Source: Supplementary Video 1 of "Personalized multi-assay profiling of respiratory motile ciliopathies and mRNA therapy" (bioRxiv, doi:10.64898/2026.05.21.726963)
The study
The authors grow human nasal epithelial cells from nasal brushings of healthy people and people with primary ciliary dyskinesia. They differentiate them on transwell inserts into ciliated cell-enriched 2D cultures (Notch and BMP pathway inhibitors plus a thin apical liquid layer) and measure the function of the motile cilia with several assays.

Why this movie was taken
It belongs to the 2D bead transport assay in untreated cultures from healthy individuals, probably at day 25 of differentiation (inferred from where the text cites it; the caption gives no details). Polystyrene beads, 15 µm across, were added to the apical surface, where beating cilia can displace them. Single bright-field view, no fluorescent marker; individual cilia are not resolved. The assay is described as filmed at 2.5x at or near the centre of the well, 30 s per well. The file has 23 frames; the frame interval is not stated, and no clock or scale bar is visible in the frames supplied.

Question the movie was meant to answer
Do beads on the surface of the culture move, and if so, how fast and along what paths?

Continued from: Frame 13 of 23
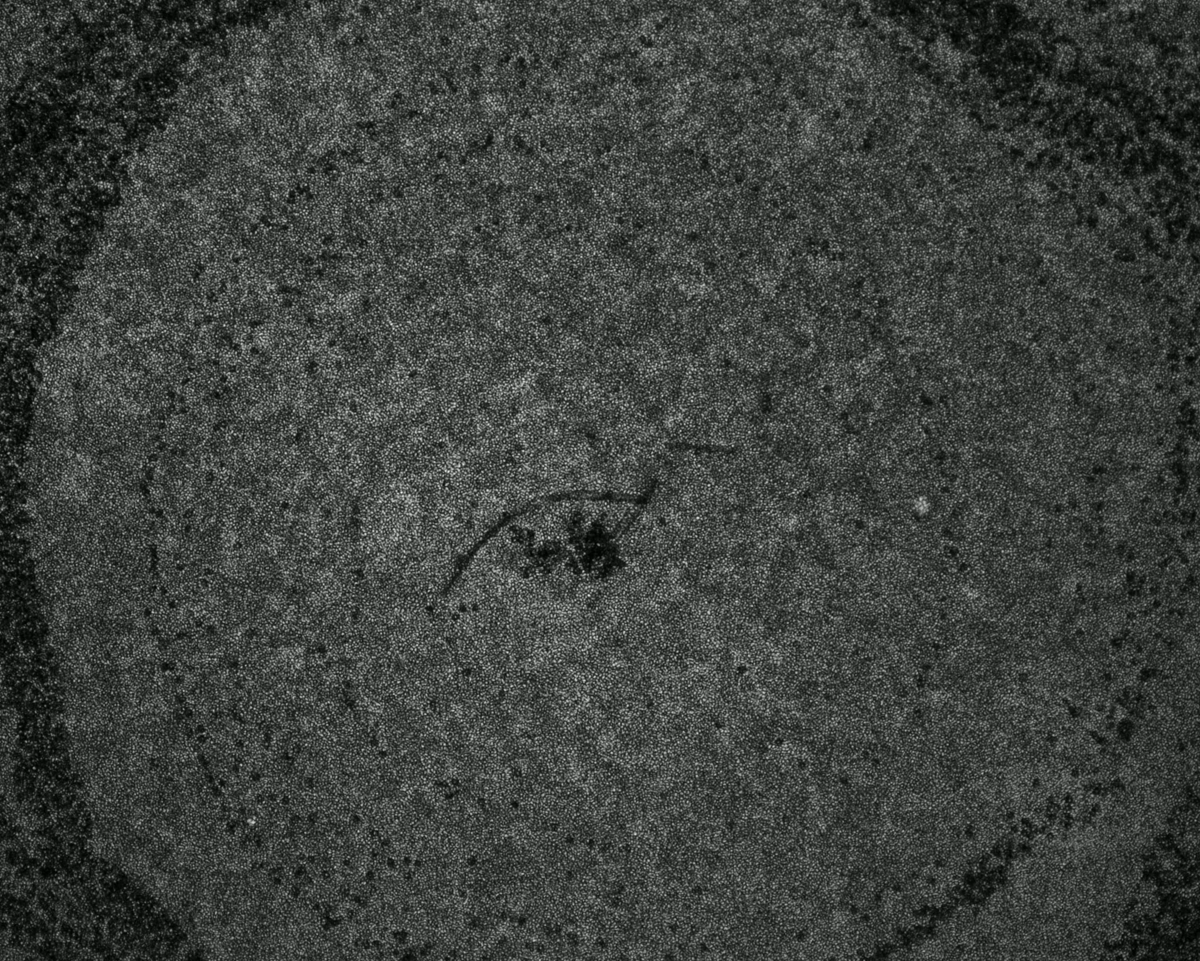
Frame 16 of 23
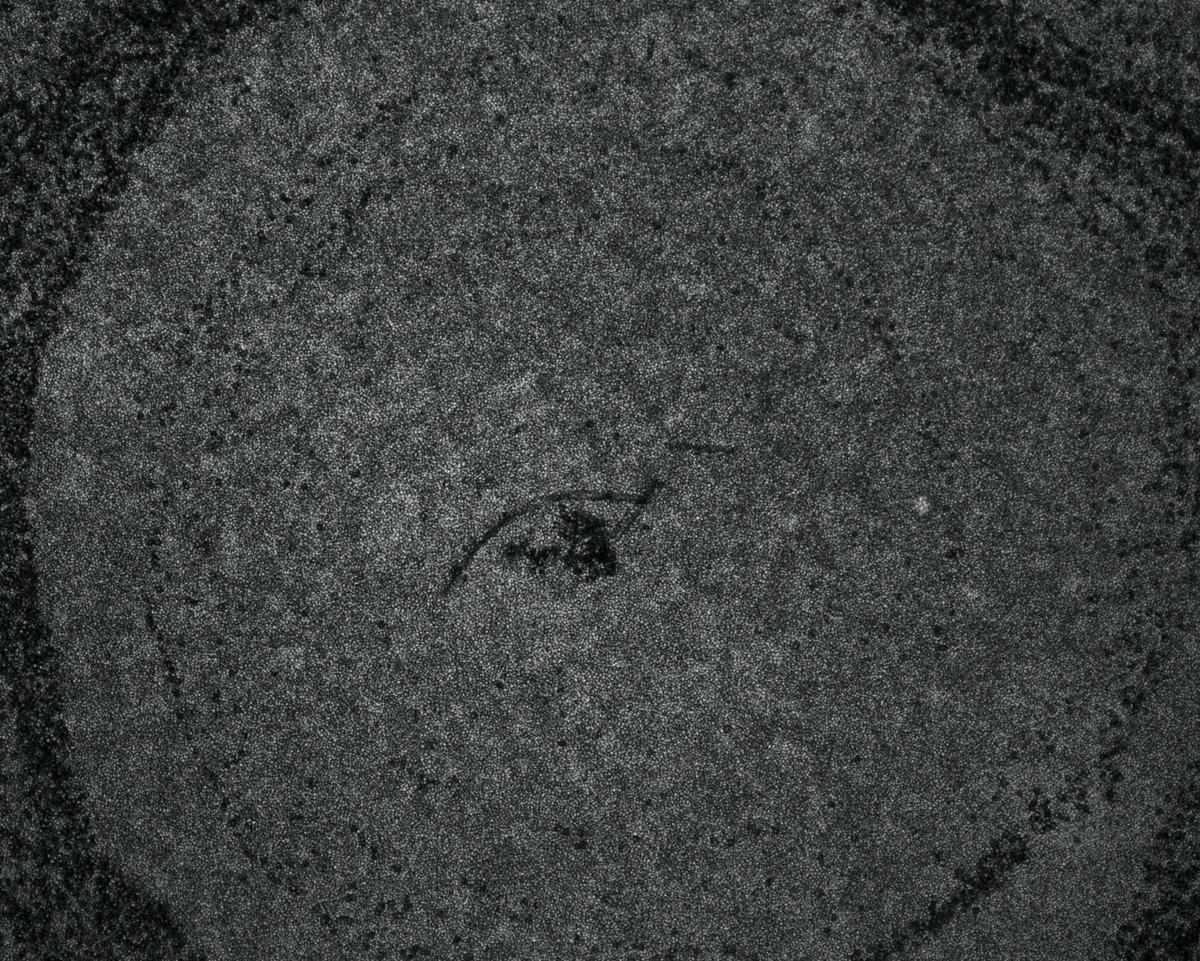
The cilia keep driving the anticlockwise vortex with no sign of slowing. A bead group near the top swings down to the upper left, the left single file slides down intact, and beads below it curve toward the bottom. Each best match turns about 20 degrees around the central clump over three frames, at a nearly constant radius, so the pace is unchanged since frame 3. The file keeps its shape, suggesting smooth flow with little shear along its own track, as aligned ciliated cells would produce.

On the outer track, each step is roughly six bead diameters, or about 90 µm if the 15 µm beads serve as the ruler. If 23 frames evenly span the 30 s recording, which is a guess, that would be around 70 µm/s.

The gap in the central clump has narrowed to a thin bridge. Its left lobe has dipped while material on its right side has risen, which is the same anticlockwise sense as the beads, at roughly 6 degrees per frame. The clump is therefore probably loose material turning at the slow core. A few beads by the lower end of the strand have left, so flow probably reaches close to the core.

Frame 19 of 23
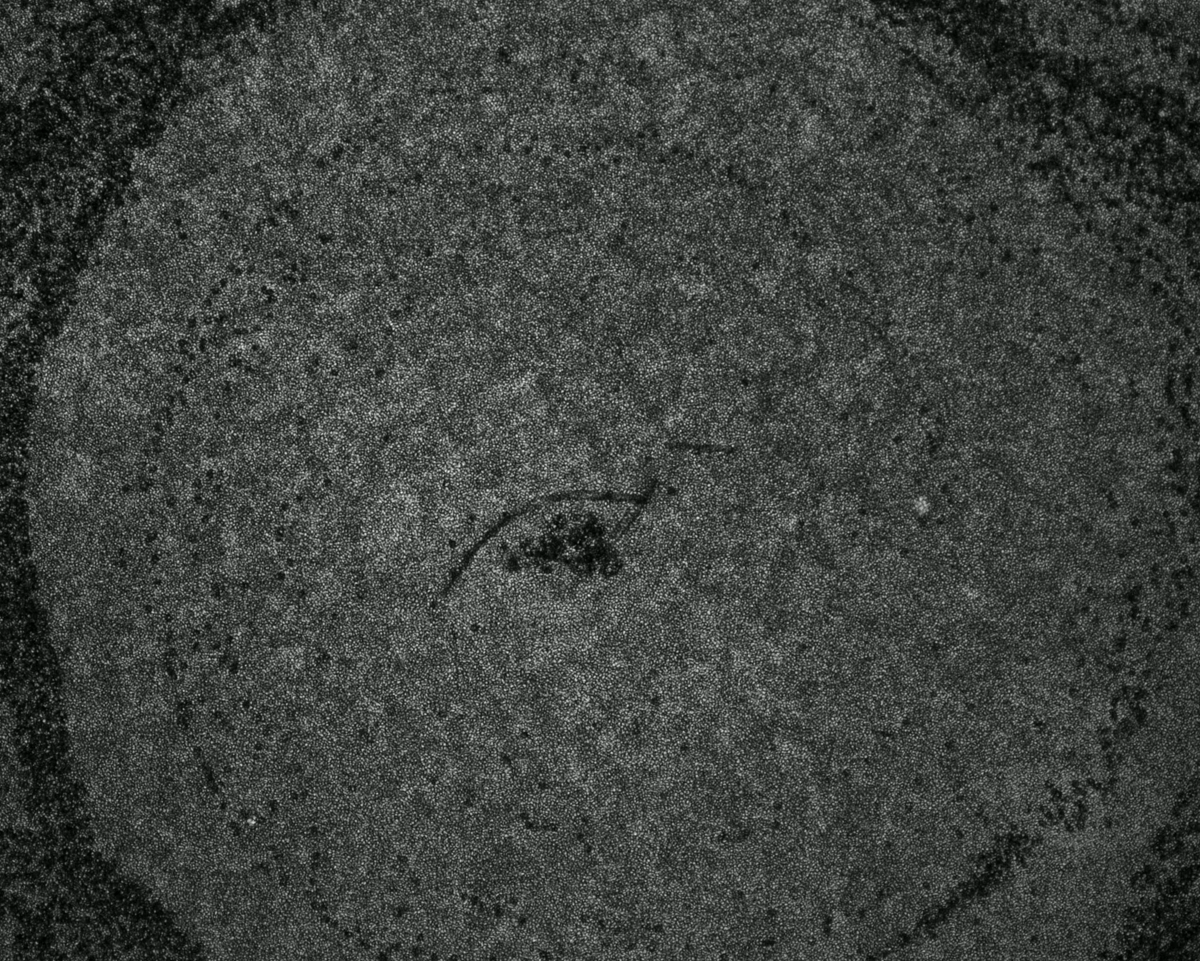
The cilia keep pushing the surface fluid round anticlockwise with no sign of fatigue or decay. A compact bead group at the upper left curves down and outward in broadly similar steps, turning just under 20 degrees around the central clump at almost constant radius, close to the earlier pace. Cilia along this stretch therefore probably still beat along the ring, while spots in the cell sheet stay fixed.

At the lower right, the dense arc keeps its outline, but knots of beads within it climb along it from frame to frame, with others arriving behind. Their steps are shorter than elsewhere, about four-fifths of the usual distance. Beads probably crowd there because the stream slows, perhaps over weaker or sparser cilia or thicker mucus, and not because they are stuck.

The central clump turns in place. Material at its top passes over toward the left, so its right mass thins and broadens, at a best fit of roughly 8 degrees per frame anticlockwise, while the strand stays put. The clump is therefore carried by the vortex at its core, slipping and deforming as it turns; a solid plug anchored to the cells would not do this.

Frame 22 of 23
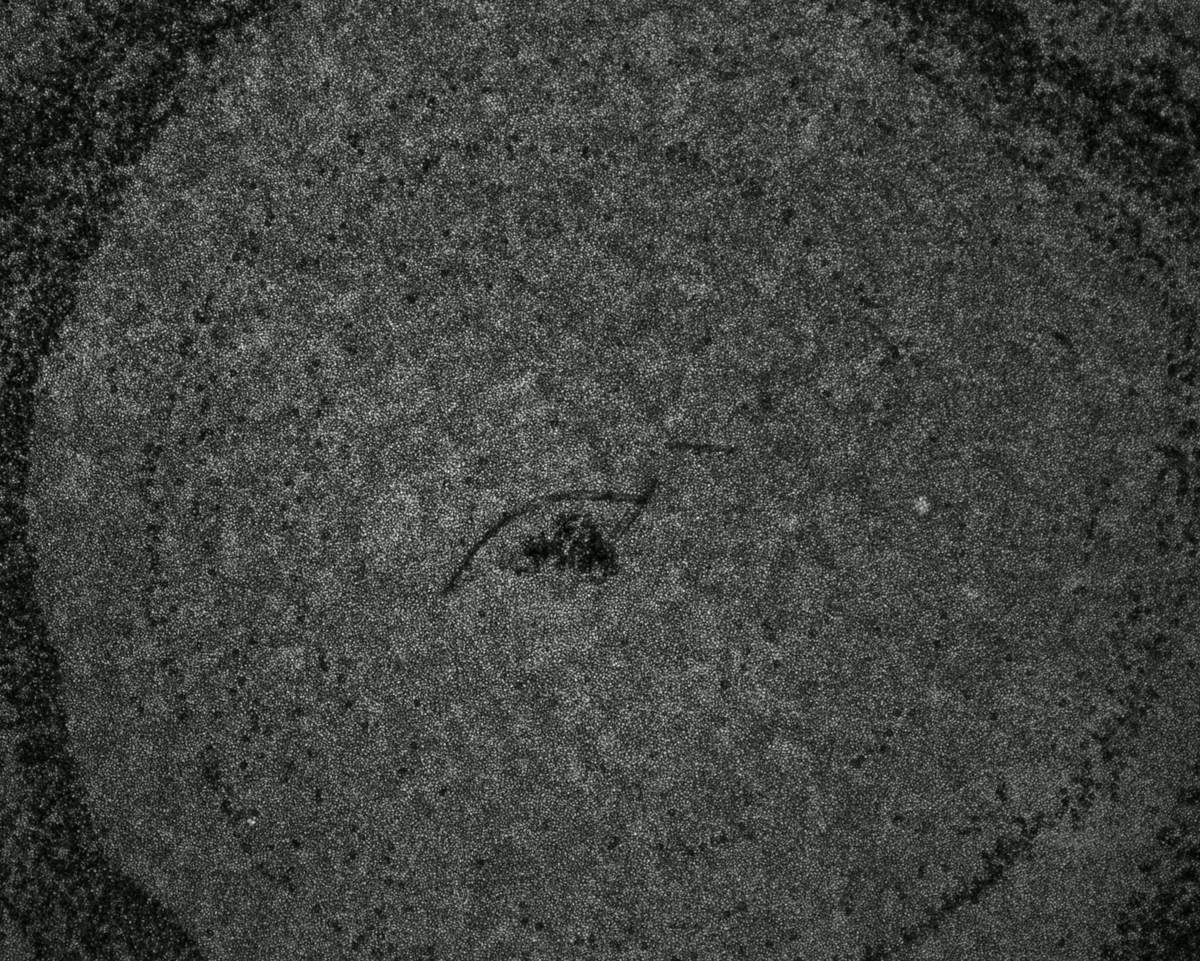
The cilia are still driving the anticlockwise vortex close to the end of the recording. The curved bead string at the upper left slides down the left flank in roughly even steps, turning about 15 to 20 degrees around the central clump, while the bright spots in the cell sheet stay put. That is about the earlier pace, so swirl left from bead loading remains an unlikely explanation. The string bunches slightly but does not scatter, as expected above ciliated cells that share a local beat direction.

Single beads beside the left arm and right tip of the strand have gone, so fluid probably moves close to the core too. The central clump has turned a little further, at roughly 4 degrees per frame: dark material that lay along its top has moved round to build up its left lobe. It keeps about the same overall size, so it is circulating its own material and not breaking up. At the lower right, beads keep climbing through the dense arc, in steps of the same shortened length, while its outline holds, so the arc is a crowded part of the stream with beads constantly replaced.

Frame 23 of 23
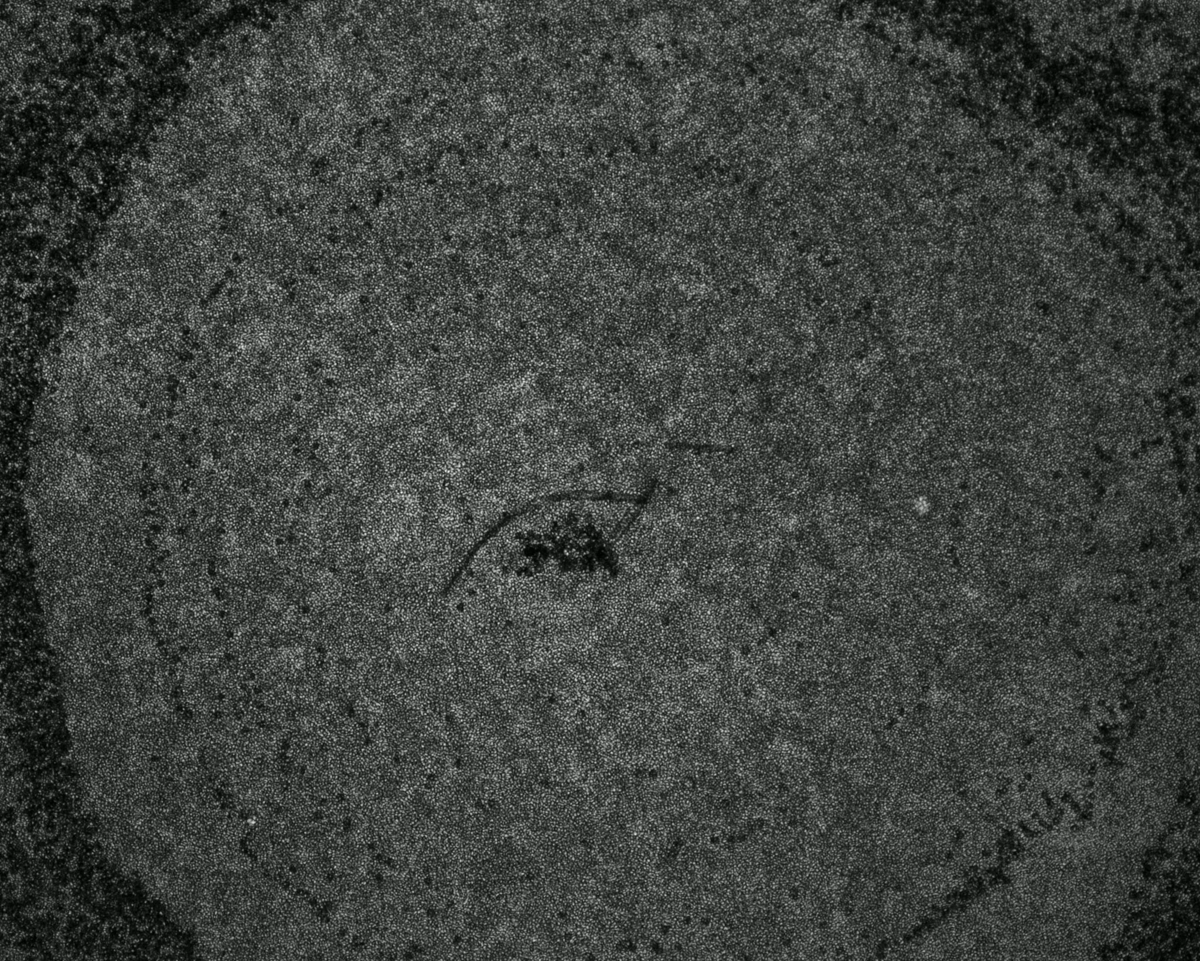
The cilia drive the anticlockwise vortex through the last frame, again at about the same pace. A bead group right of the centre moves up and inward, the left file descends, and the lower-left string curves toward the bottom. Bead patterns at middle distance turn roughly 7 degrees around the central clump in this one step, those nearer the centre about 8 and those farther out about 6, while the bright spots in the cell sheet stay fixed. Inner and outer beads thus cover similar distances, so the liquid is sheared and not rotating as one disc.

The clump rearranges slightly without leaving the core. At the lower right, the dense arc and the crowded rim keep their outlines while the rim's beads on the left move on down it.

For the assay, the beads do move, along roughly circular paths with no visible slowing. The simplest reading is motile cilia whose beat directions turn gradually around the sheet, although individual beats are unseen. Each step is about six bead diameters, but absolute speed still needs the frame interval, so my earlier 70 µm/s remains a guess.

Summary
In this nasal epithelium, dynein-driven cilia normally push the overlying fluid, and net transport requires neighbouring cells to beat in similar directions. Here the sheet most likely sustains one large anticlockwise vortex that fills the field, although individual beats are unseen. Bead positions changed by frame 2 while spots in the cell sheet stayed fixed, so beads moved over the cells. The flow runs the same way at every part of the ring. Bead patterns at middle distance turned about 7 degrees per frame from the first step to the last, with no slowing, which favours continuous ciliary work over swirl left by bead loading. Inner beads turned faster, about 8 to 10 degrees per frame, and outer ones about 6, so over the movie they completed roughly half and a third of a circuit. The crowded rim and the dense lower-right arc kept their outlines while beads streamed through them. The central clump stayed at the core and turned slowly the same way, roughly 5 degrees per frame on average, beside a fixed strand.

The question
Largely answered, except for absolute speed. Beads clearly move, along roughly circular, anticlockwise paths around the central clump. Single beads look alike, so these paths come from matched bead patterns over the whole field and not from continuous tracks. Beyond a slow core, bead speed is nearly uniform at about six bead diameters, or some 90 µm, per frame, and somewhat less along the lower-right arc. If 23 frames evenly span 30 s, that is around 70 µm/s, which is a guess until the frame interval is known. An untreated healthy culture alone also cannot prove that cilia drive the flow.

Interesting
1. Inner and outer beads covered similar distances per frame, so angular speed fell outward and the layer was sheared. Bronchial swirls carrying mucus were instead often seen to turn at constant angular speed (PMC5799192). Fairly sure of the profile, unsure of the cause: a watery layer without a mucus raft, or ciliary drive that does not rise with radius. Map beat direction, cilia density and bead speed against radius, with and without added mucus.

2. Beads in the dense lower-right arc advanced in steps about a fifth shorter than elsewhere, so they probably crowd where the stream slows. Fairly sure that they move, unsure why they slow. Sparse or misaligned cilia, thicker mucus or fluid depth could do it. Stain cilia and mucins there, and repeat after washing.

3. The clump turned and deformed within the core, more slowly than beads farther out, so it is probably loose beads or debris gathered at the eye of the vortex and not a plug fixed to the cells. Fairly sure of the turning, unsure what holds it together. Film faster at higher magnification, stain mucins, and remove the strand to see whether a clump re-forms.

